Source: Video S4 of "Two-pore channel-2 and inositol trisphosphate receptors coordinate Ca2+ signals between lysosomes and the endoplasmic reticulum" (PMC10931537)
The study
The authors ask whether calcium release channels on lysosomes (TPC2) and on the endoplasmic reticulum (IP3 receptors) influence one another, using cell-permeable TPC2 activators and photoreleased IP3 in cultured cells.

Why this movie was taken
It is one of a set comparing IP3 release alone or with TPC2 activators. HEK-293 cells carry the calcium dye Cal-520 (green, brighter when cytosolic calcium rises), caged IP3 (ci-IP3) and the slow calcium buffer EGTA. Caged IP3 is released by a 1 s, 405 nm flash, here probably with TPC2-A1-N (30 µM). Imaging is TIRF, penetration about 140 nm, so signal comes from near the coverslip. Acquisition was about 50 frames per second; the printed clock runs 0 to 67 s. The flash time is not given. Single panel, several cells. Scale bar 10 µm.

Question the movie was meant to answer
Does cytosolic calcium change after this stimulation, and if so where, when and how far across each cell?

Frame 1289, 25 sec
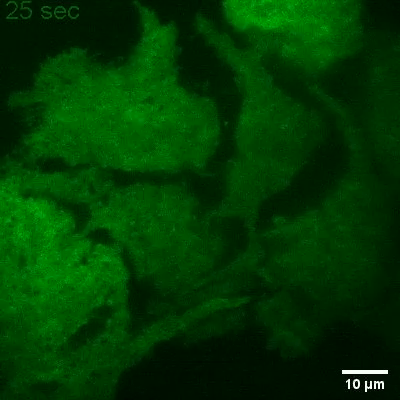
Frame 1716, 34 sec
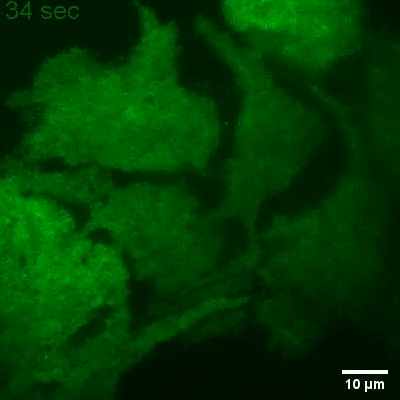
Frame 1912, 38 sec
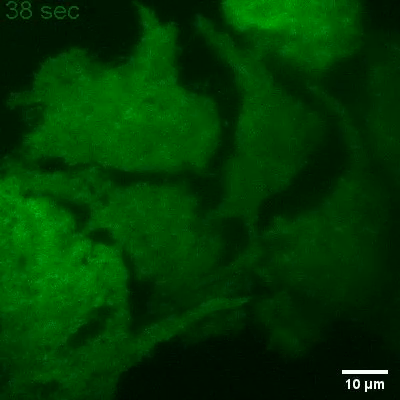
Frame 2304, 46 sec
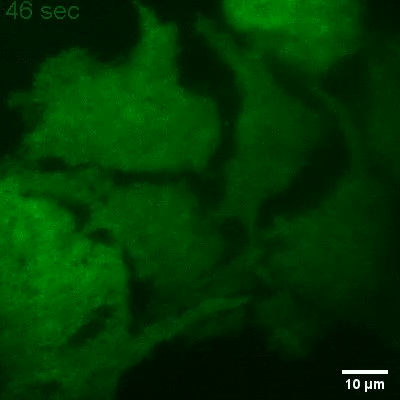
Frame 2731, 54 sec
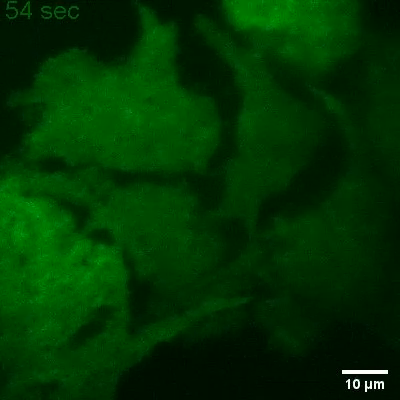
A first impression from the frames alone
One fixed spot about 1.5 µm wide flickers for nearly 40 s, then stops abruptly. Frames: the notes record a small spot that starts at about 23 s, switches on and off from one tenth of a second to the next, and falls silent at about 62 s. It recurs at the same place in the contact sheets (for example frames 1262, 1359, 1456, 1844, 2038 and 2232). Established: IP3-receptor puffs are brief, occasional and usually wider. Inference: the size, duration and sharp end fit one or a few channels gating repeatedly. The channel could be a lone IP3 receptor, TPC2 on a docked lysosome, or a surface calcium channel. The late start, about 20 s after the probable flash, is unexplained. It may be a different class of signal from the puffs.

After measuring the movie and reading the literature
One tiny calcium spot flickers for 38 seconds
In one cell of one recording, after release of a calcium-mobilising messenger probably combined with a lysosome-channel activator, one immobile spot near the membrane, about half as wide as most other local calcium signals there, flickered almost continuously for 38 seconds and then stopped within about half a second; which channel made it is unknown.

What cannot be tested comes first. The file gives one sample per 0.12 s, so channel dwell times are out of reach, and no control here removes external calcium, blocks IP3 receptors or marks lysosomes. The one available test of a single channel, discrete brightness levels, came out negative, though sampling and compression make it weak.

What is seen concerns one site in one cell, in one of six movies. The spot is quiet until 23.4 s apart from one threshold blip. Until 62.1 s it is bright in 86% of 323 samples, with no gap above 0.48 s; afterwards none of 49 samples is bright. Its centre shifts less than 0.2 µm. Random places in the same cell do not behave this way, and it has the highest jump count in all six movies. So the first reader's observation holds, including the width: 1.3-1.4 µm early on, against a median of 2.45 µm for sites in this movie.

Several measurements temper it. Narrow signals occur elsewhere; I traced eight other candidates and none has a long flickering bout, so only the combination is unusual. Integrated brightness is below seven of eight single events but within the range of all sites. Dimming and widening after about 30 s may be optical or bleaching, because a static speck and cell texture fade too. The late start is less odd than claimed: neighbouring sites in the cell begin at about 22.5 s.

Identity is untested. An ER IP3-receptor site driven by both stimuli is my first choice at 40%. A surface channel follows at 35%: the bath contains calcium and TPC2-A1-N has reported TPC-independent effects. A bout of about 7 s in IP3-receptor knockout cells shows such activity does not always need those receptors, though it is wider and slower. A single lysosome is unlikely to hold enough calcium, by my estimate.

The paper circles this site in three Fig. 4B projections and plots a spike train from what is probably another site. Its analysis stops 30 s after the flash, and its kinetics figure gives only event rise and fall times below about 100 ms. Nearest known are the paper's own repetitive puffs and the immobile puff sites of PMC5702060. What is left as new is the length, narrowness and stop of one site: a real, modest, single example of a known kind.

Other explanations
1. Surface channel (Orai, Piezo-like or an off-target of TPC2-A1-N), about 35%. For: narrow, near-membrane, long-lived; the HEK bath HBS2 contains 1.26 mM calcium, so influx is possible; TPC2-A1-N raises calcium in cells without TPCs. Against: no direct evidence; neighbouring release sites started at about the same time. Test not run: calcium-free bath.
2. TPC2 on one docked lysosome alone, about 10%. For: N probably present; a 7 s bout occurs in IP3-receptor knockout cells (1 site clearly), so bouts do not always need IP3 receptors. Against: that bout is wider (3.25 µm) and slower (correlation at 0.12 s 0.37 against 0.08). By my estimate from assumed values, a 0.5 µm lysosome at 0.5 mM holds about 20,000 free calcium ions, under 1 s of a 0.1 pA current; buffering and refilling would extend this.
3. Ordinary train of puffs or tuffs merged by sampling, about 10%. For: Fig. 4B trace; mostly sub-0.12 s correlation. Against: small width, few gaps. It overlaps the favoured reading.
4. Vesicle, dust or compression artefact, under 5%. Against: immobile, up to about +0.9, flat before and after, reversible within 0.12 s. A real static speck at x=226, y=123 only fades slowly.

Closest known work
Nearest: PMC10931537 (source, opened). Same movie, site circled, a repetitive spike train plotted in this condition. Left as new: the 38 s length, the narrow width and the stop, at one site.
PMC9346130 (passages opened): TPC2 'tuffs' in HEK cells by the same TIRF method, analysed to 30 s; no long bout in the passages read.
PMC5702060 (passages opened): IP3 puffs recur at sites immobile for many minutes; blips last a few milliseconds. Same: fixed sites. Differs: separate brief events.
PMC6127726 (passages opened): puffs about 30 ms, about 63 ms with type 2 receptors and a tail of very long events; stepwise closures. Differs: not tens of seconds of flicker.
PMC7253181 (passages opened): flurries of puffs during global signals. Differs: one site, no global rise.
PMC6685976 (passages opened): Piezo1 surface flickers by TIRF. Differs: cell type and stimulus.
PMC12446622 (passages opened): TPC-independent action of TPC2-A1-N; bears on identity only.
PMC13192893 (not opened, search abstract only): optical single Orai1 recording.

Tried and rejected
- First blind search missed the spot because its own flicker inflated the noise estimate; a low-percentile baseline and jump counts found it.
- Discrete levels by mixture fits: not supported.
- Full-rate dwell times: impossible; consecutive frame requests return every 6th frame.
- First all-movie width survey returned nothing; rerun in a check.
- Looking for a second example: eight other narrow recurrent or narrow candidates traced. x=93, y=229 in this movie is one peak near 42-43 s plus a few seconds of smaller ones; the rest are isolated spikes, a late cell rise or near noise. Rejected. The narrow fit at N+P x=207, y=158 was not traced here (its region shows a late rise).
- Long 'bouts' in a check elsewhere are mostly drift, bleaching or global rise.
- IP3 and P+IP3 detections at about x=34, y=32, 2.0-2.2 s, occur at the same place in both movies: judged an overlay artefact.

